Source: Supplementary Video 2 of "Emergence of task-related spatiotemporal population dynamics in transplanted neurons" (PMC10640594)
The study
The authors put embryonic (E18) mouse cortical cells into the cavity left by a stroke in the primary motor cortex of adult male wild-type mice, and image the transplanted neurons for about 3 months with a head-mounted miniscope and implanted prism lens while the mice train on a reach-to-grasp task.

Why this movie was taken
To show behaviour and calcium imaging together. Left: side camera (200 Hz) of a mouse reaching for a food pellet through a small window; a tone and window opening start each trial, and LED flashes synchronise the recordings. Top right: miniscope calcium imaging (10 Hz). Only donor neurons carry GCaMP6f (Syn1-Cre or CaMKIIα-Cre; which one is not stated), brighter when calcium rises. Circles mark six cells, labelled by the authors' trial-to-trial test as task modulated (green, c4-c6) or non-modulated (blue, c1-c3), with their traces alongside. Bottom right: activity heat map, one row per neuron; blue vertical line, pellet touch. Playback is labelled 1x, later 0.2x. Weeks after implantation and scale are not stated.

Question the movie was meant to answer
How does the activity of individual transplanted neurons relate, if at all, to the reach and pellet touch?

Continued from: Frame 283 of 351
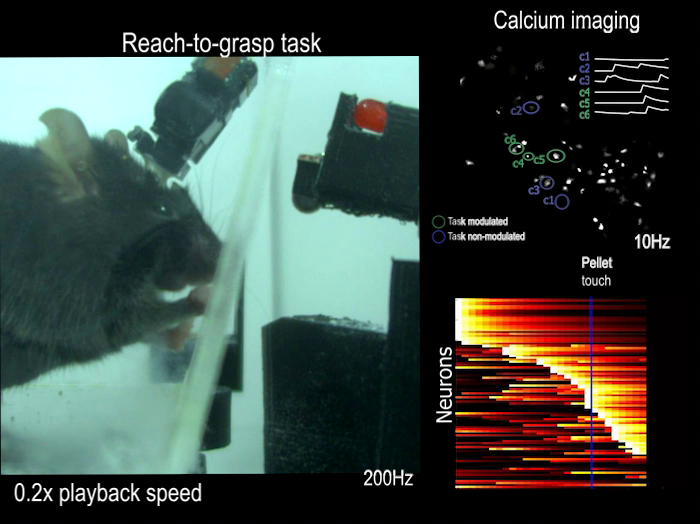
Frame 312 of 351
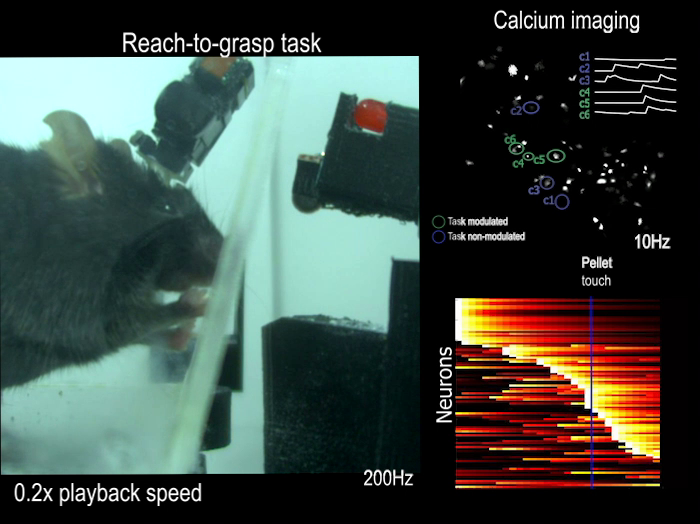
The mouse keeps its forepaws at its mouth for about 0.2-0.3 s, ending roughly 1 s after touch, with only a slight backward tilt of the head. This is probably feeding posture, with any jaw or tongue movement hidden.

A large donor neuron on the far side of c2 from the task-modulated cells nonetheless brightens sharply near the start of this hold and stays bright. Several smaller ones follow in the next calcium frames, mostly around c2 and at the graft edge beyond c1. No new limb movement accompanies these onsets, so chewing, oral or paw contact could supply the input, or the cells could have fired spontaneously. The rises are scattered while most other donor neurons hold steady or fade, which argues against a focus or brain-motion change.

Task-modulated c4-c6 continue to decay, as does non-modulated c3, and c1 has not yet made the late rise seen at normal speed. Each new sample adds only a few peaking neurons, so the grouped recruitment around contact has given way to sparse firing by individual cells.

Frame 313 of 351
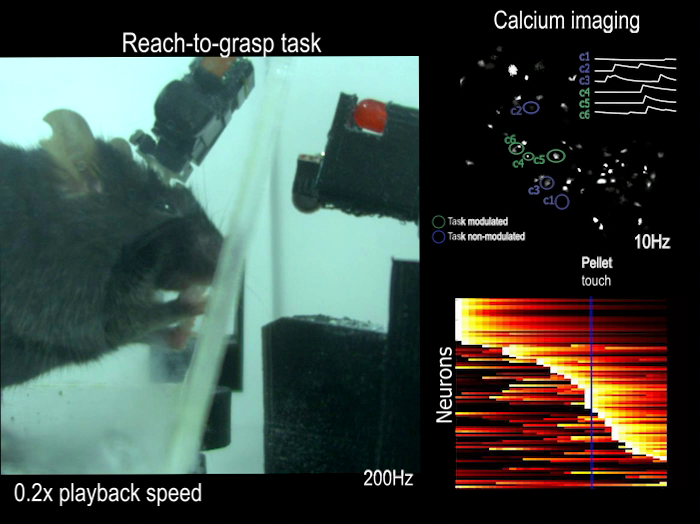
The mouse is still holding its forepaws at its mouth, with no visible movement over what is probably about 10 ms, so nothing in its behaviour could have prompted a new graft response.

The heat map gains one 0.1 s sample, roughly 1 s after touch, in which only one or two donor neurons reach a first peak. Most cells that peaked from contact through withdrawal keep fading slowly, as expected when GCaMP6f calcium clears without much new spiking. This extends the sparse recruitment already described for the hold.

A minority of donor neurons still have not reached their maximum. If rows are sorted by peak time, their strongest activity falls later, although several were already partly active before touch. These cells probably fire more than once, and their largest response is not tied to the reach in this trial.

The calcium image and c1-c6 traces have not advanced, so they add nothing yet.

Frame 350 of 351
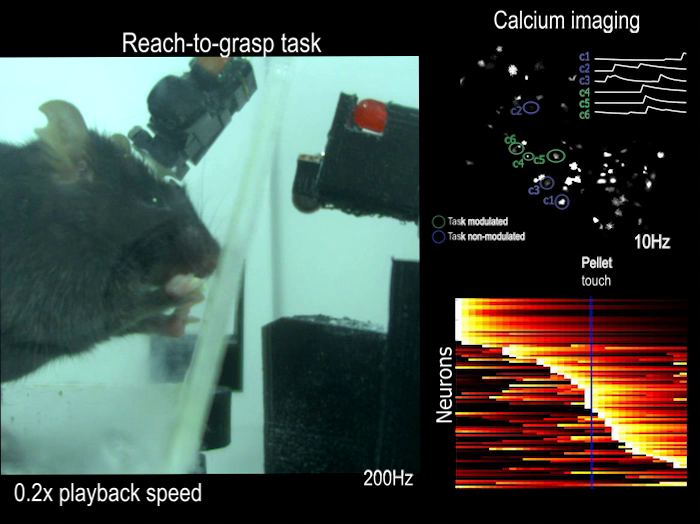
The mouse is probably still feeding, but shifts posture slightly: over about 0.35 s, ending roughly 1.4 s after touch, its muzzle lifts and draws back while the forepaws stay at the mouth.

Donor neurons now fire again in a small group. Non-modulated c1, almost quiet until now, rises steeply; its trace places this 16 samples after c4's, about 1.5 s after touch. Cells between c1 and the dense cluster brighten, as do others beside c3, and weaker ones appear at the edge of the dense cluster. Several neurons that had peaked earlier also regain signal, so this is partly re-engagement. Oral, forepaw or neck feedback could drive it, as could local network activity or spontaneous firing.

Task-modulated c4-c6 keep decaying without a new large rise, so in this trial their large transients stay near the reach and grasp. c1's trace jumps before its soma brightens, opposite to c3. Calcium image, traces and heat map therefore do not keep a constant offset, and order across panels is uncertain by up to about 0.3 s, although order within the traces or the heat map holds.

Some neurons still have no peak as the window closes; their strongest activity may fall later.

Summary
Reaching depends on motor circuits driving the limb while touch and proprioception report back; donor neurons can take part only through synaptic input. Their GCaMP6f signal reports spike-linked calcium, with lag. From about 1.5 s before touch, while the mouse waits and orients, parts of the graft are already active. Non-modulated c3 brightens about 1.5 s and c2 about 1.2 s before touch, without a reach, while task-modulated c4-c6 stay quiet. The forepaw starts lifting about 0.4-0.5 s before touch. c2 rises again during late extension, then c4 in the last 0.1 s sample before touch, c5 in the first after it and c6 in the second, as the largest new group of donor neurons peaks. During retrieval c4-c6 decay; c3 fires again about 0.6-0.7 s after touch, near the paw's arrival at the mouth. With the paws at the mouth, recruitment becomes sparse, until c1 and neighbouring cells brighten about 1.5 s after touch. The slow section replays the same trial, so all this is one reach.

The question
The movie answers partly. In this trial, c4-c6 rise from quiet baselines within about 0.2 s of touch, and about a tenth of the imaged neurons first peak in the sample ending at contact (frames 30-37; slower in 163-233). c4 probably precedes touch, so contact is unlikely to have started it; c5 and c6 rise at or after touch, so movement and contact cannot be separated for them. Others follow different phases: c3 fires before the reach and again late in retrieval (18, 253), c1 during probable feeding (350). c2 rises during the reach too, so one trial cannot separate the classes. Calcium image, traces and heat map advance at different rates, drifting apart by up to about 0.3 s, so calcium times here are counted in samples against the heat map's touch line. The movie shows timing, not consistency across trials, causation or recovery.

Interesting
1. c2, c4, c5 and c6 rise one sample apart across extension and grasp. Donor cells might receive inputs tied to different reach phases. Confidence is moderate in the order but low in its meaning, given one trial and 10 Hz sampling. Faster imaging of many reaches, including missed or absent pellets, would separate movement from touch.

2. An unusually large group peaks at contact, and a second, about two-thirds as large, 0.3-0.4 s later; sorting alone does not create shared peaks. Common host drive is plausible; moderate confidence in the grouping, low in its cause. In other grafts, rabies tracing shows host neurons innervating transplanted cells (PMC5253698). Compare group size with time-shuffled data, then silence thalamic or cortical inputs identified by such tracing.

3. c1 and nearby cells brighten together during probable feeding, and the dense cluster is active both while waiting and with the paws at the mouth. Nearby donor neurons might share inputs or excite one another. Confidence is low, as signal spillover could contribute: c5's soma rebrightens without a step in its own trace. Test whether correlation falls with distance after neuropil correction, then stimulate single donor cells while imaging neighbours.

